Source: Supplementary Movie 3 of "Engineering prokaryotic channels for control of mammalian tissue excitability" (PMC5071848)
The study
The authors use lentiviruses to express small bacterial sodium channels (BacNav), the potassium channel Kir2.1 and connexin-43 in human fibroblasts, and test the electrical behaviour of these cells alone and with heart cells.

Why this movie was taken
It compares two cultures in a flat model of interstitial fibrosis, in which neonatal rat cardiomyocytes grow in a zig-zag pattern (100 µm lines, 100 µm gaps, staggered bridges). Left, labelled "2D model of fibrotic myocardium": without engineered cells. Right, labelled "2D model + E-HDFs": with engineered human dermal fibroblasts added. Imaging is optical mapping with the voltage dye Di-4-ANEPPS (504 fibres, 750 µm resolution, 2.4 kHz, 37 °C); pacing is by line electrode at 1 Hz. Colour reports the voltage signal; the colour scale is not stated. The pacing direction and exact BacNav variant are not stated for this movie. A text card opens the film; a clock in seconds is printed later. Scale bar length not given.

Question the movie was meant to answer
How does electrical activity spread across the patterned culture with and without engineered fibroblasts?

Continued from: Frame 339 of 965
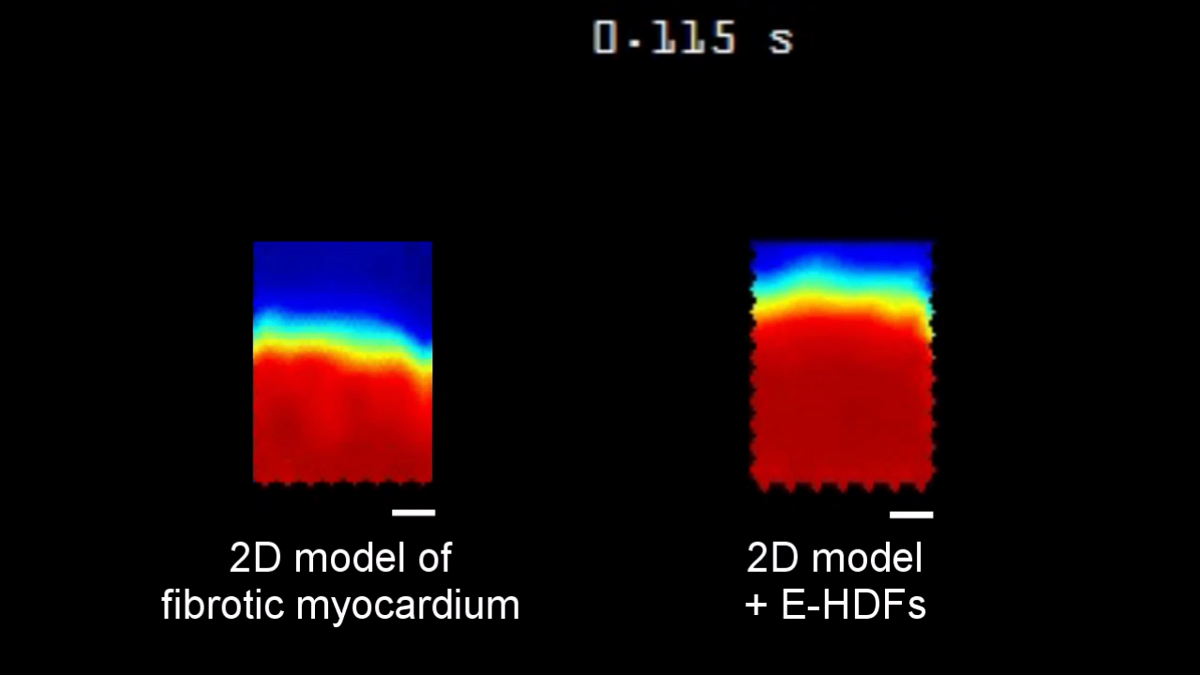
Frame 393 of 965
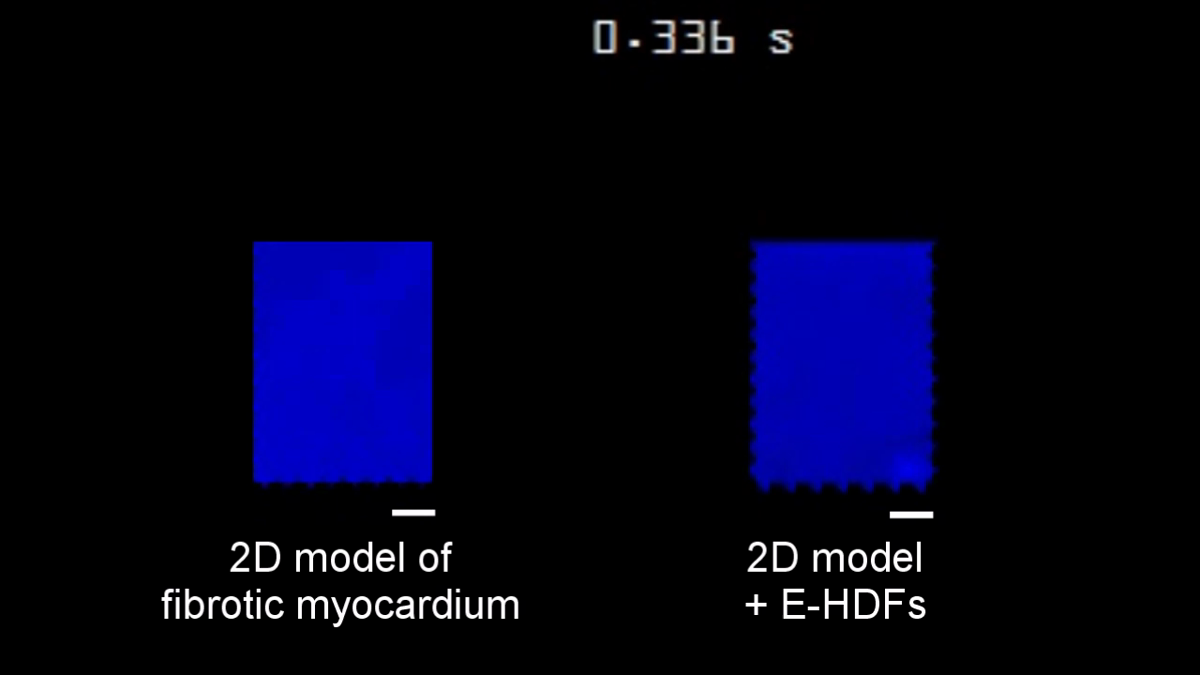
Both sheets repolarise and return to rest, repeating the earlier sequence with no second wave; as a probable replay, this adds detail rather than a new beat. Recovery differs from activation. The upstroke crossed as a narrow front, whereas voltage now declines as a shallow, patchy gradient spanning the sheet. Each cell probably leaves its plateau as calcium current wanes and potassium current takes over, with coupling smoothing differences between neighbours.

The E-HDF culture is already slightly below peak at 0.156 s and lower throughout by 0.188–0.221 s, including far from the electrode. Yet by 0.262 s its far edge resembles the untreated one, and both sheets are near baseline at 0.303 s. My shorter-plateau reading therefore needs refining: E-HDF cells start down earlier but decline more gradually, particularly at the far edge. Current drawn by repolarising fibroblasts could do this, as could pooled fibroblast signal.

The E-HDF corner spot again lags during late recovery without spreading, which favours slow local repolarisation over an ectopic focus.

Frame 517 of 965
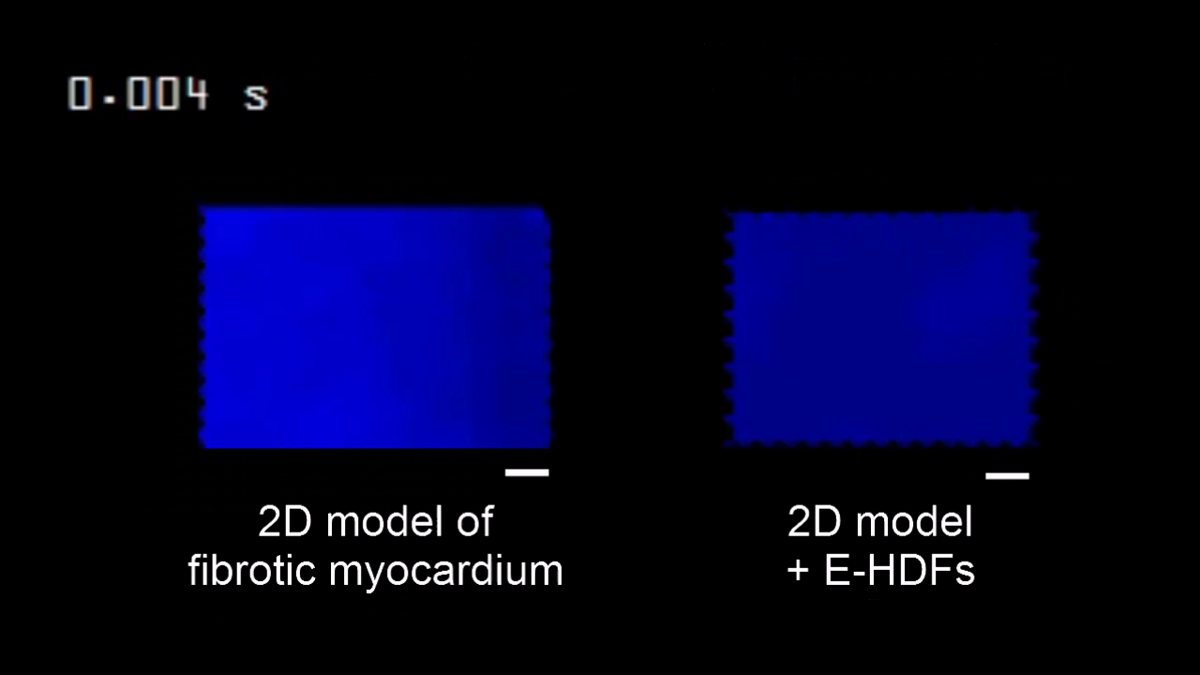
The test now turns across the strands, where the fibrosis-like pattern should matter most. The diagram, not yet data, places the line electrode along the outermost strand. In the untreated culture the impulse must then run to a bridge, cross, and travel along the next strand to a staggered bridge, losing current at each branch. E-HDFs fill those gaps and could offer direct routes. In other cultures, unmodified fibroblasts have passively relayed impulses over similar distances with long delays, so crossing alone would not prove BacNav firing; speed will matter.

At 0.004 s neither sheet shows a front. The E-HDF culture is evenly low, but the untreated Di-4-ANEPPS signal rises smoothly away from the expected pacing side. Far myocytes may still be finishing repolarisation after a late previous activation, though 1 Hz leaves long for recovery, and baseline drift is equally plausible. The untreated field is slightly longer, so wave speed should be compared, not crossing time alone.

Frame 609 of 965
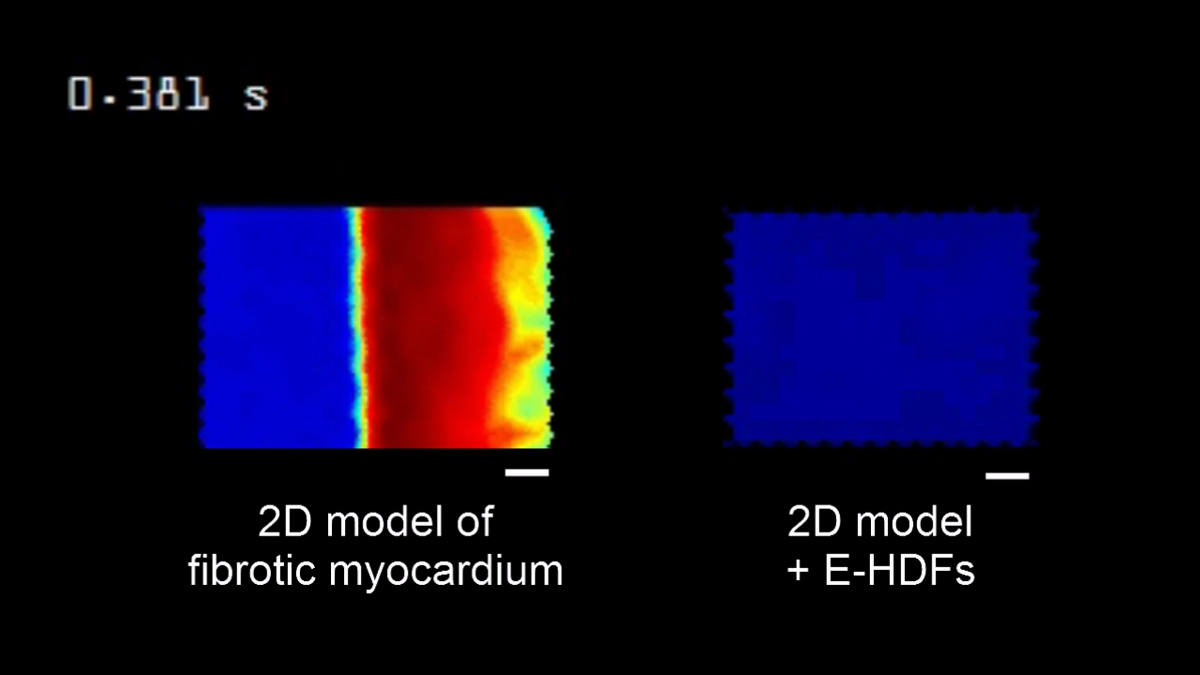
Filling the gaps with E-HDFs speeds spread across the strands. From 0.135 to 0.192 s the wave crosses about 65% of their sheet, whereas the untreated front takes from 0.135 to 0.381 s to cover about 55% of its slightly longer one. That is roughly a four-fold difference in speed, far beyond any difference along the strands. The untreated front is slow yet unbroken, as expected from detours and current loss at bridges. At about 0.307 s it breaks ahead at one margin, and excitation then fills in along the newly reached strands by 0.332 s; a locally better connection there is the likely cause.

At 200 µm per strand and gap, the stated fibre spacing implies about 2 ms or less per step with E-HDFs. Unmodified myofibroblast inserts relaying passively have delayed impulses by about 30 ms [PMC4502285], so this speed favours active BacNav current, without proving it.

E-HDF cells near the electrode are at rest by 0.250 s, while untreated edge cells hold their plateau to about 0.35 s and have lost roughly a third of their signal by 0.381 s. Downstream cells, still freshly depolarised, may prolong that plateau. The untreated far-side signal stays level to 0.119 s, so drift explains it better than unfinished recovery.

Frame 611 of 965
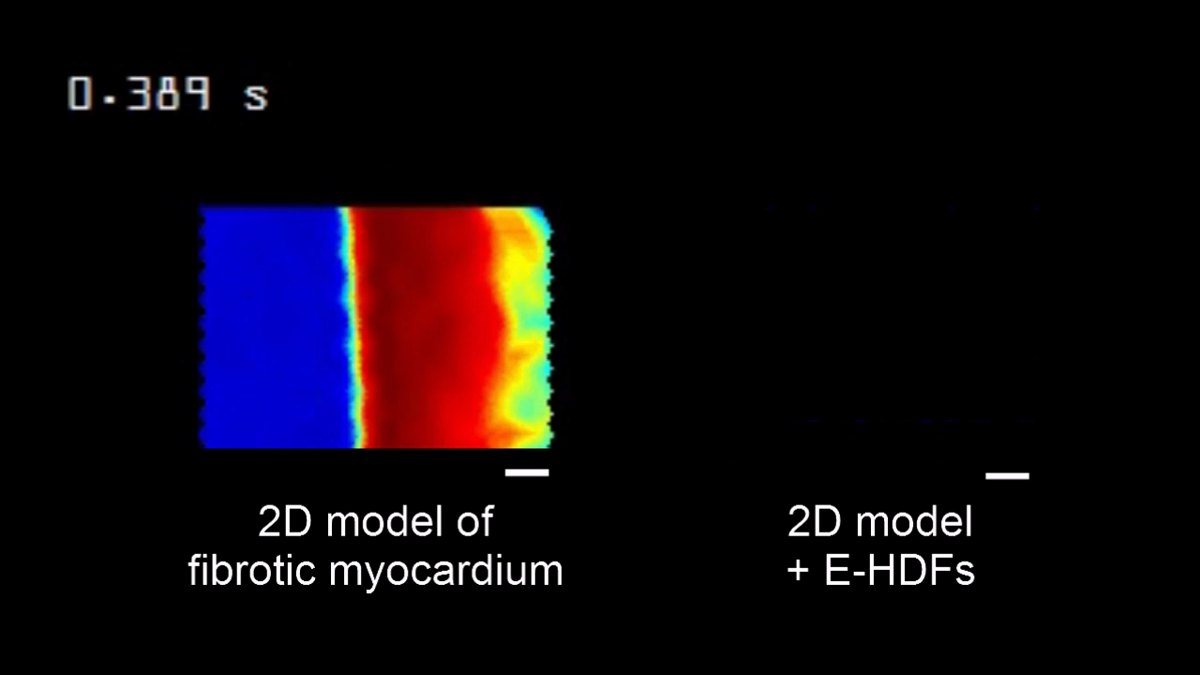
The untreated cardiomyocytes are still relaying the impulse slowly across their strands. In these 8 ms the front gains only about 2% of the sheet, close to its earlier average, and roughly two-fifths of the cells ahead still await activation. One side advances more than the other, so the front tilts slightly. Uneven delays at the staggered bridges could cause this, though individual crossings are unresolved.

The pacing-edge cells repolarise only slightly further, so the whole excited band, from front to recovering tail, fits within little more than half the sheet. Slow conduction packs the action potential into this short wavelength; in heart tissue generally, that makes re-entry easier because recovered cells lie closer to active ones. No re-entry is visible here. The faster E-HDF wave would span more than its sheet.

The E-HDF signal vanishes because its recording ends, not because its already resting cells change voltage.

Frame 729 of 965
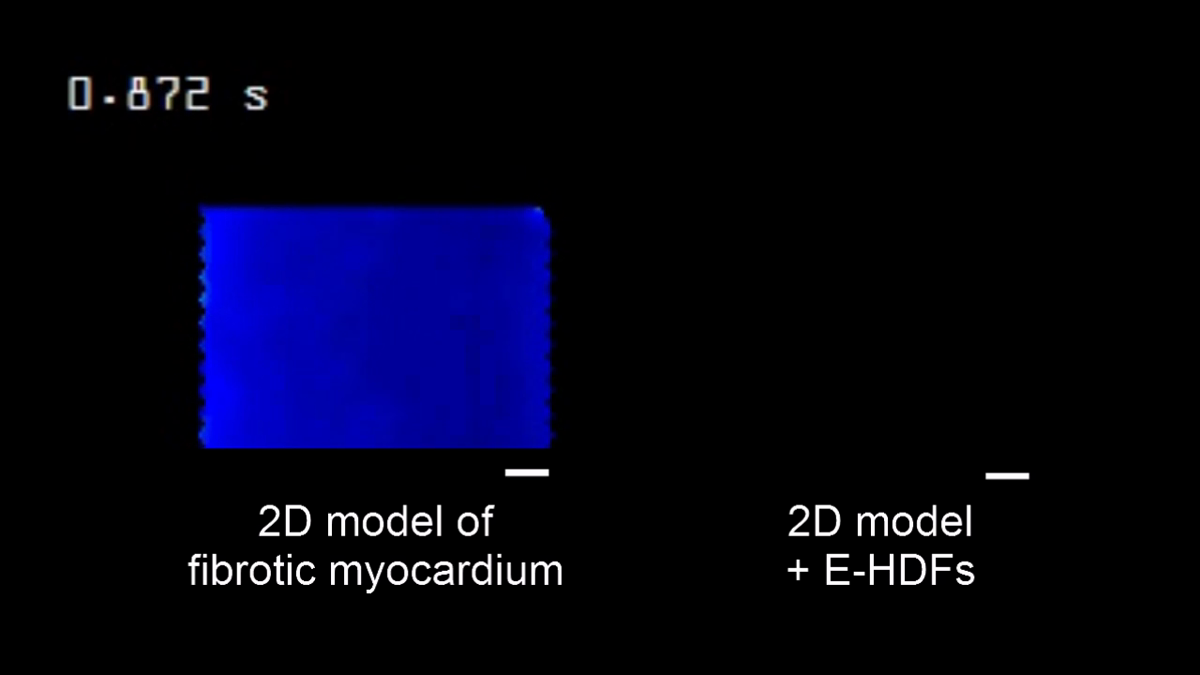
The untreated cardiomyocytes carry the impulse across all their strands without block, but slowly. Their front is about 56% across at 0.389 s, 74% at 0.471 s and 90% at 0.545 s, so the steady pace suggests that each strand-to-bridge step costs a similar delay. Its tilt does not grow, probably because conduction along the strands evens out local lags. The far edge should fire near 0.59 s, and all of it is depolarised by 0.627 s.

Repolarisation follows at nearly the same pace, putting local action potentials at about 0.23 s at half height throughout the sheet. Slow activation thus staggers recovery into a travelling band, unlike the shallow gradient seen along the strands. Edge cells beside the electrode stay depolarised only about 0.02 s longer, so prolongation by downstream cells is small. By the same measure untreated action potentials lasted only about 0.13 s along the strands; the direction of spread or a difference between cultures could account for this.

By 0.872 s the sheet is near rest, with a faint residual signal at the last-activated edge. Its middle strands are already below their 0.004 s level, which again points to drift in the starting gradient. No re-entry or ectopic firing follows, so slow conduction alone did not trigger arrhythmia in this beat.

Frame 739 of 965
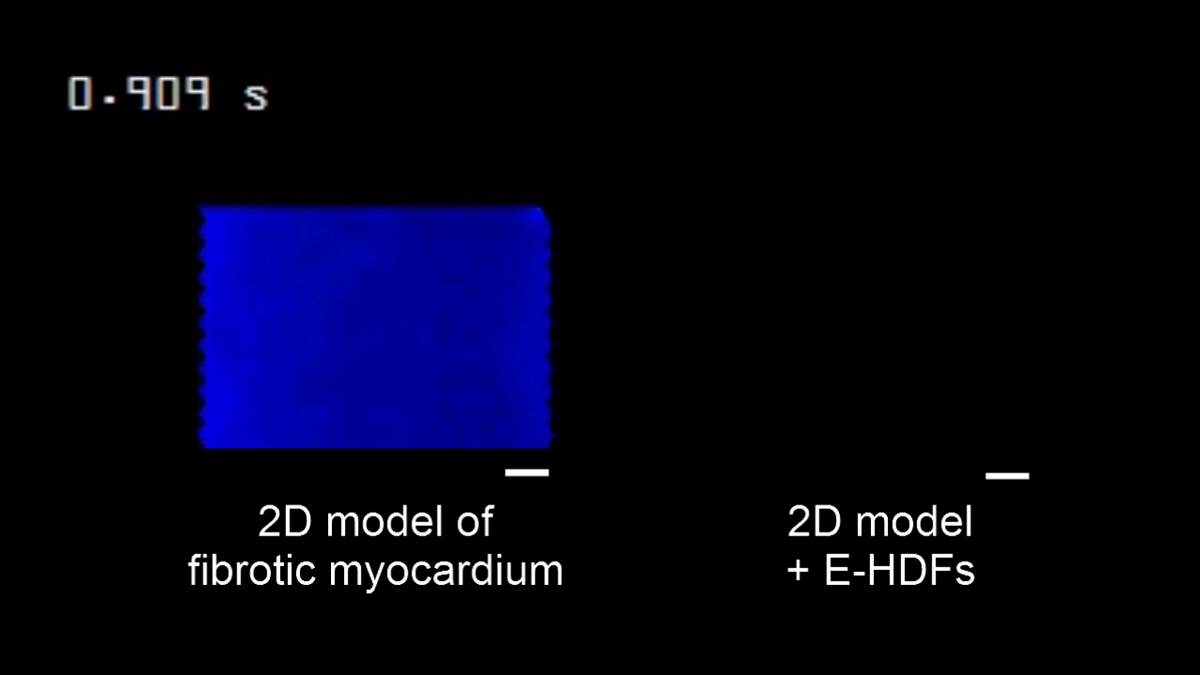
The last-activated cardiomyocytes of the untreated culture are finishing repolarisation. The Di-4-ANEPPS signal along their edge fades quickly after 0.872 s and levels off by about 0.9 s, leaving only a shallow rise above the rest of the sheet, which changes much less. These cells fired near 0.59 s, so they are about 0.3 s past their upstroke and in the slow final approach to rest. There, inward-rectifier potassium current is probably restoring the last few millivolts while sodium channels complete their recovery; slow optical drift could add to the tail.

No new front or ectopic focus appears. At 1 Hz, the next stimulus should reach the pacing edge near 1.1 s, and these far cells about half a second later, so slow spread delays their recovery but does not deprive them of rest time.

The middle strands now sit well below their 0.004 s level although about 0.1 s of the cycle is still to run. This again makes drift a better source of that starting gradient than unfinished recovery.

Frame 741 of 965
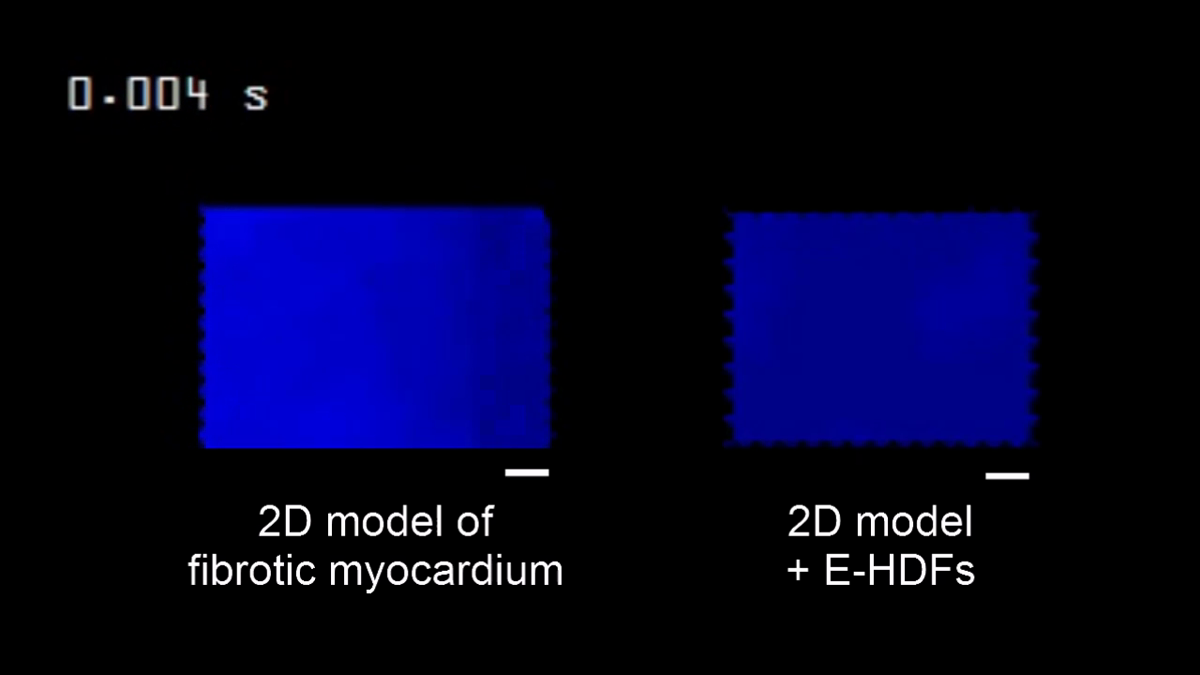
Both cultures are back at the pre-stimulus state of the transverse test. The clock jumps from 0.909 to 0.004 s and the E-HDF recording reappears, so this is very probably a replay of the same beat and not evidence that the conduction difference repeats. Neither sheet has an activation front, and the E-HDF culture is low and nearly even, consistent with polarised, recovered cells.

The jump tests late recovery in the untreated cardiomyocytes directly. At 0.004 s their Di-4-ANEPPS signal is clearly higher across the middle strands than at 0.909 s, and about equal at the far edge. If each 1 Hz beat follows the same course, 0.004 s comes about 0.1 s later in the cycle, so these cells should be closer to rest, not further from it.

Baseline drift or dye bleaching therefore fits the starting gradient best. Incomplete recovery would require an unusually late or prolonged previous beat, which is not shown.

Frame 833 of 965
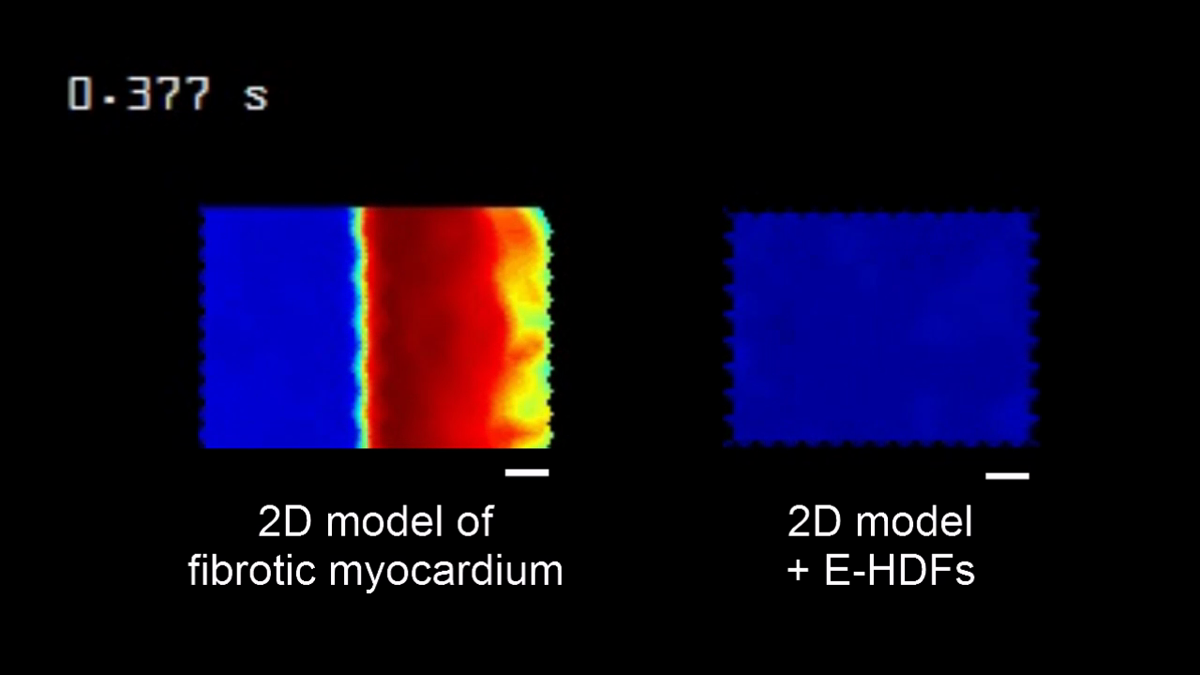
The replayed transverse beat shows E-HDF cells finishing excitation and recovery while almost half the untreated strands still wait to fire. At 0.131 s the E-HDF wave is already a third across and the untreated edge is only being captured, so part of its lead is earlier onset. The roughly four-fold speed difference remains, however, as the E-HDF front is almost across by 0.188 s and the untreated one only just past halfway by 0.377 s.

Action potentials are also much shorter with E-HDFs in this direction, about 0.10 s at half height, whereas untreated edge cells are still about two-thirds depolarised more than 0.2 s after firing. Kir2.1 current drawn through gap junctions could contribute, though pooled fibroblast signal remains possible. Along the strands, however, both cultures lasted about 0.13 s, so longer action potentials on the untreated side account for most of this contrast.

E-HDF margins lead the centre, perhaps from uneven fibroblast filling. At 0.311 s one untreated margin has broken ahead; its newly reached strands fill in within about 25 ms and the front stays nearly straight to 0.377 s, which supports levelling along the strands.

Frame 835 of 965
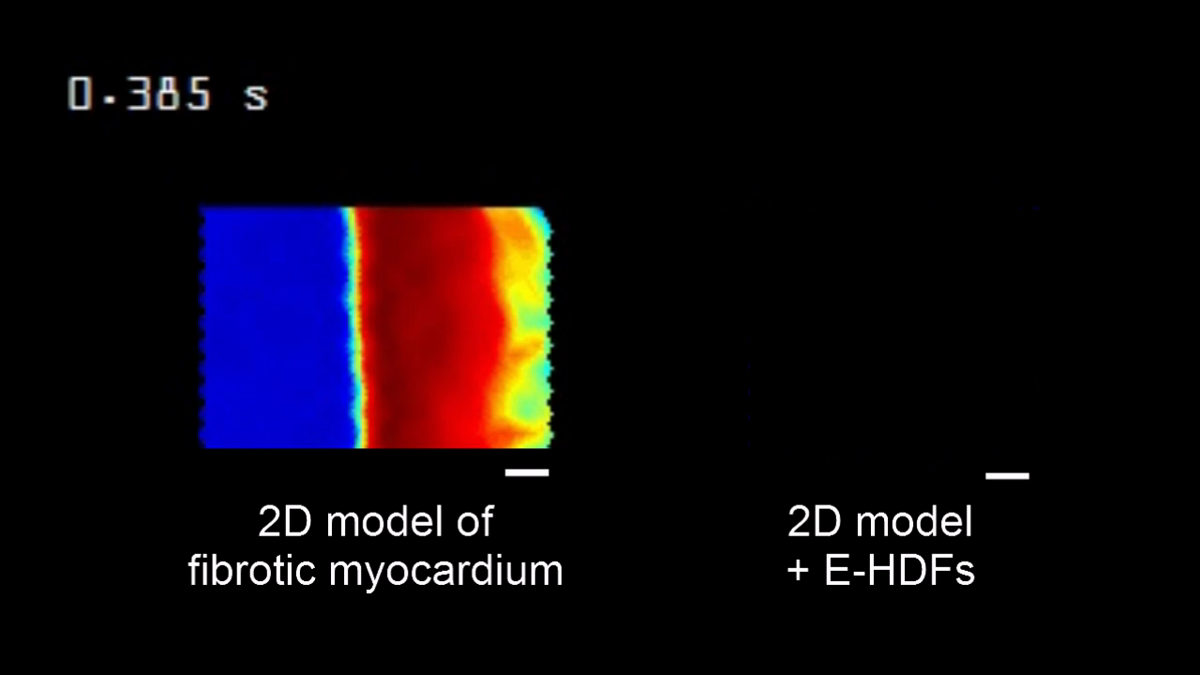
The untreated cardiomyocytes are still passing the impulse slowly from strand to strand, and in these 8 ms they do so unevenly: one margin gains about 2% of the sheet while the opposite margin hardly moves. The front, nearly straight at 0.377 s, is slightly tilted again at 0.385 s. Probably the leading margin crosses its next bridges first, and excitation then runs along the newly reached strands toward the lagging side, as it did after the earlier breakthrough. This tilt is a lag of only about 10 ms, within the roughly 25 ms that along-strand conduction needs to cross a sheet. Sampling at 750 µm could also exaggerate such steps.

Pacing-edge cells repolarise only slightly further and patchily, far more slowly than the upstroke. The E-HDF recording simply ends, as in the first showing, with its cells already at rest.

